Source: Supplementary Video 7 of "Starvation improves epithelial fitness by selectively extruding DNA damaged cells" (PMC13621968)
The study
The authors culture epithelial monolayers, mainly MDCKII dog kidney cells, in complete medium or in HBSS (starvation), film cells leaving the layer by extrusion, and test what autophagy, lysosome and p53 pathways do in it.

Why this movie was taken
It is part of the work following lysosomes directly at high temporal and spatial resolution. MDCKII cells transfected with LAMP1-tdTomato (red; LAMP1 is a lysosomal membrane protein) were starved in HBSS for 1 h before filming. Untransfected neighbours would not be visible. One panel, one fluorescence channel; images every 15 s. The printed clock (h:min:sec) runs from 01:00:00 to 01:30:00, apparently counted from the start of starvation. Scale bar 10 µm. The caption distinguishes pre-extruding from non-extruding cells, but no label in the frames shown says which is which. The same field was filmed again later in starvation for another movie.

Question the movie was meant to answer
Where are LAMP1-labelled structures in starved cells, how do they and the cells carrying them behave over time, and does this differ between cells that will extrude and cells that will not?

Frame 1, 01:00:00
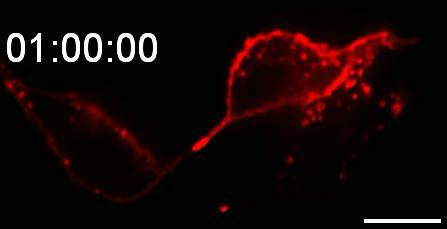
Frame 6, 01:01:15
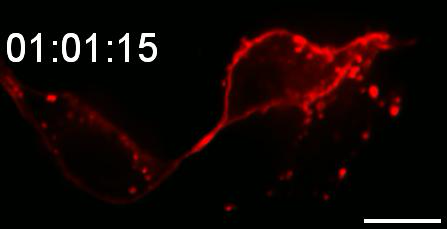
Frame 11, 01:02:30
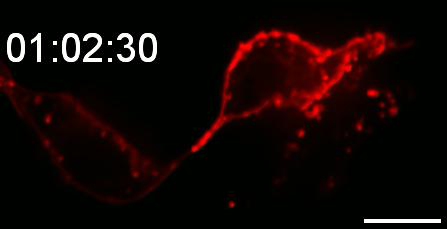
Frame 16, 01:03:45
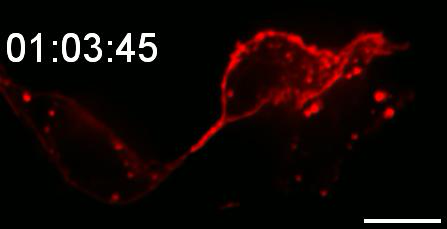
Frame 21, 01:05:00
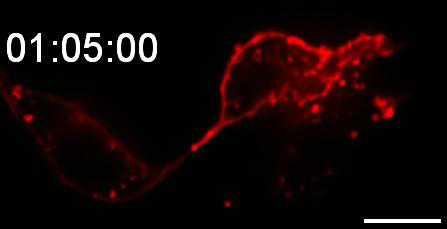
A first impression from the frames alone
Cells destined to extrude carry LAMP1 along their whole outline hours before any shape change; the staying cell shows mainly vesicles. Seen: throughout the half hour the bright and dim cells have continuous LAMP1 borders, while the presumed adjoining cell shows puncta with at most a very faint margin. Its vesicles are as bright as many in the outlined cells, and the dim cell is outlined despite weak puncta, so total expression does not obviously explain the difference. Fates come from the later movie of this field, as recorded in the summary: both outlined cells extrude and the adjoining cell stays. Known: overexpressed LAMP1 can pass through the plasma membrane, and lysosomal exocytosis can also place it there. Inference: a high surface-to-vesicle LAMP1 ratio could be an early sign of lysosomal exocytosis or membrane-repair stress in cells that will leave, or overexpression itself could stress them. Only three cells are available, so this is an association.

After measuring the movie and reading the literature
Lysosome-protein outlines do not single out leaving cells
In one starved field two cells that later leave the layer carry a lysosomal protein all round their edge and one that stays shows mostly dots, but in a second movie from the same paper at least six outlined cells stay, so an outline alone does not mark cells that will leave and may only reflect the protein being over-produced.

The test that would decide this, fate against border LAMP1 in many expression-matched starved and fed cells, cannot be run from these movies. The nearest available test goes against the claim.

The observation is real for three cells in one field. Two have continuous LAMP1 outlines and both leave later; the third shows mainly moving vesicles and is still present when filming ends. With CellMask marking the membrane, vesicle-suppressed red contrast is 123 in the bright cell and 12.2 in the dim cell, against 3.3, 1.7 and -0.7 on three sides of the third and -0.1 on untransfected borders. The third cell is therefore weakly and partly outlined, not bare. During the half hour the outlines neither build up nor fade: about 22 throughout in the dim cell and 109-124 in the bright one.

The interpretation, that an outline marks cells destined to leave, is not supported. In the paper's pHLARE movie, also a LAMP1 construct, 6 of 6 cells scored as staying to 03:50 are outlined, five of them from time zero. Of three leavers, one is mainly punctate beforehand and two are too bright or blurred to score. Outlines are thus common among cells that stay. That movie is widefield and colour-compressed, I scored it by eye, and some outlined cells could leave after it ends.

Why these three cells differ is untested. My preferred account is a surface pool left by transient over-expression: LAMP1 normally passes through the plasma membrane on its way to lysosomes, and the brightest cell has the strongest outline. Several measurements resist it. The dim cell's border exceeds the third cell's by more than their intensities do, and the third cell's vesicles are at least as bright. The dim border also rises relative to CellMask between about 2 h and 3 h 20, from 0.295 to 0.545, which exocytosis could cause; but that cell is shrinking, and the staying cell rises by a similar factor. Cell height may contribute, since the third cell's CellMask border is fainter and on its left side its ratio is close to the dim cell's.

The source paper claims lysosomal traffic to the membrane in pre-extruding cells only; the parts I read do not measure standing outlines or control for expression. Its figure images could not be opened. What remains is a modest caution: in these data a LAMP1 outline alone should not be read as a sign of coming extrusion. A weak link at matched expression stays possible, at about 8 %.

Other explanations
The main explanation and rivals 1-3 can coexist; percentages are the chance that each contributes materially to the difference between these three cells.
1. Early lysosomal exocytosis in cells about to leave (authors' model), about 20 %. For: 2 of 2 outlined cells leave; paper's secretome and Video 7 caption; dim border R/G rises from 0.295 to 0.545 between about 2 h and 3 h 20. Against: 6 of 6 outlined stayers in movie 9; flat borders at 1:00-1:30, although a steady state of exocytosis and retrieval would also be flat; the third cell's border rises by a similar factor (about 1.5). Shrinkage of the dim cell could concentrate its membrane.
2. Over-expression stresses cells, so outline and extrusion share a cause, about 20 %. For: both strongly labelled outlined cells leave here; very bright movie-9 cell leaves. Against: the dim cell leaves before the five-fold brighter one; outlined cells stay in movie 9.
3. Focal plane or cell height, about 30 %. For: third cell's CellMask border is weaker (27-30 against 44.5); no z-stack. Against: its right-side red/green is about a quarter of the dim cell's. On its left side the ratio (vesicles included) is close to the dim cell's, 0.223 against 0.295, which favours this rival.
4. Artefact of drift, clipping or repeated frames, under 5 %: consecutive frames all differ, though the printed clock adds to that difference; clipping is below 1 % in footprints; pattern returns in movie 8.

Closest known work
Nearest opened: PMC13621968 (source). Same: membrane traffic of LAMP1 claimed for pre-extruding cells. Differs: standing outline not measured or related to fate. 
PMC13193097 (opened, passages): newly made LAMP1 goes to the plasma membrane and then to lysosomes, and can recycle back. Same: surface LAMP1. Differs: HeLa, RUSH reporter, no starvation or extrusion.
PMC11809577 (opened, passages): small plasma-membrane LAMP1 pool and several routes; no extrusion.
PMC8755444 and PMC11377567 (not opened, search abstracts only): lysosome exocytosis in epithelial defence and after lysosome damage.
Left as new: only the caution that, in the paper's own pHLARE movie, outlined cells stay.

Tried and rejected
Fixed-line border profiles and a first drift-following version showed the dim border rising from near zero; this was mistracking in blocks 1-2, and a line drawn on the cell at both ends of the movie gave a flat value. The whole-footprint expression match of dim and third cells (15.1, 14.8) was set aside because it includes glow and vesicles beside the bright cell; it remains evidence against an expression-only account. Rim-to-centre profiles in movie 9 merged touching cells, so outlines there were scored by eye. Searches for LAMP1 outlines before extrusion found only the source paper.

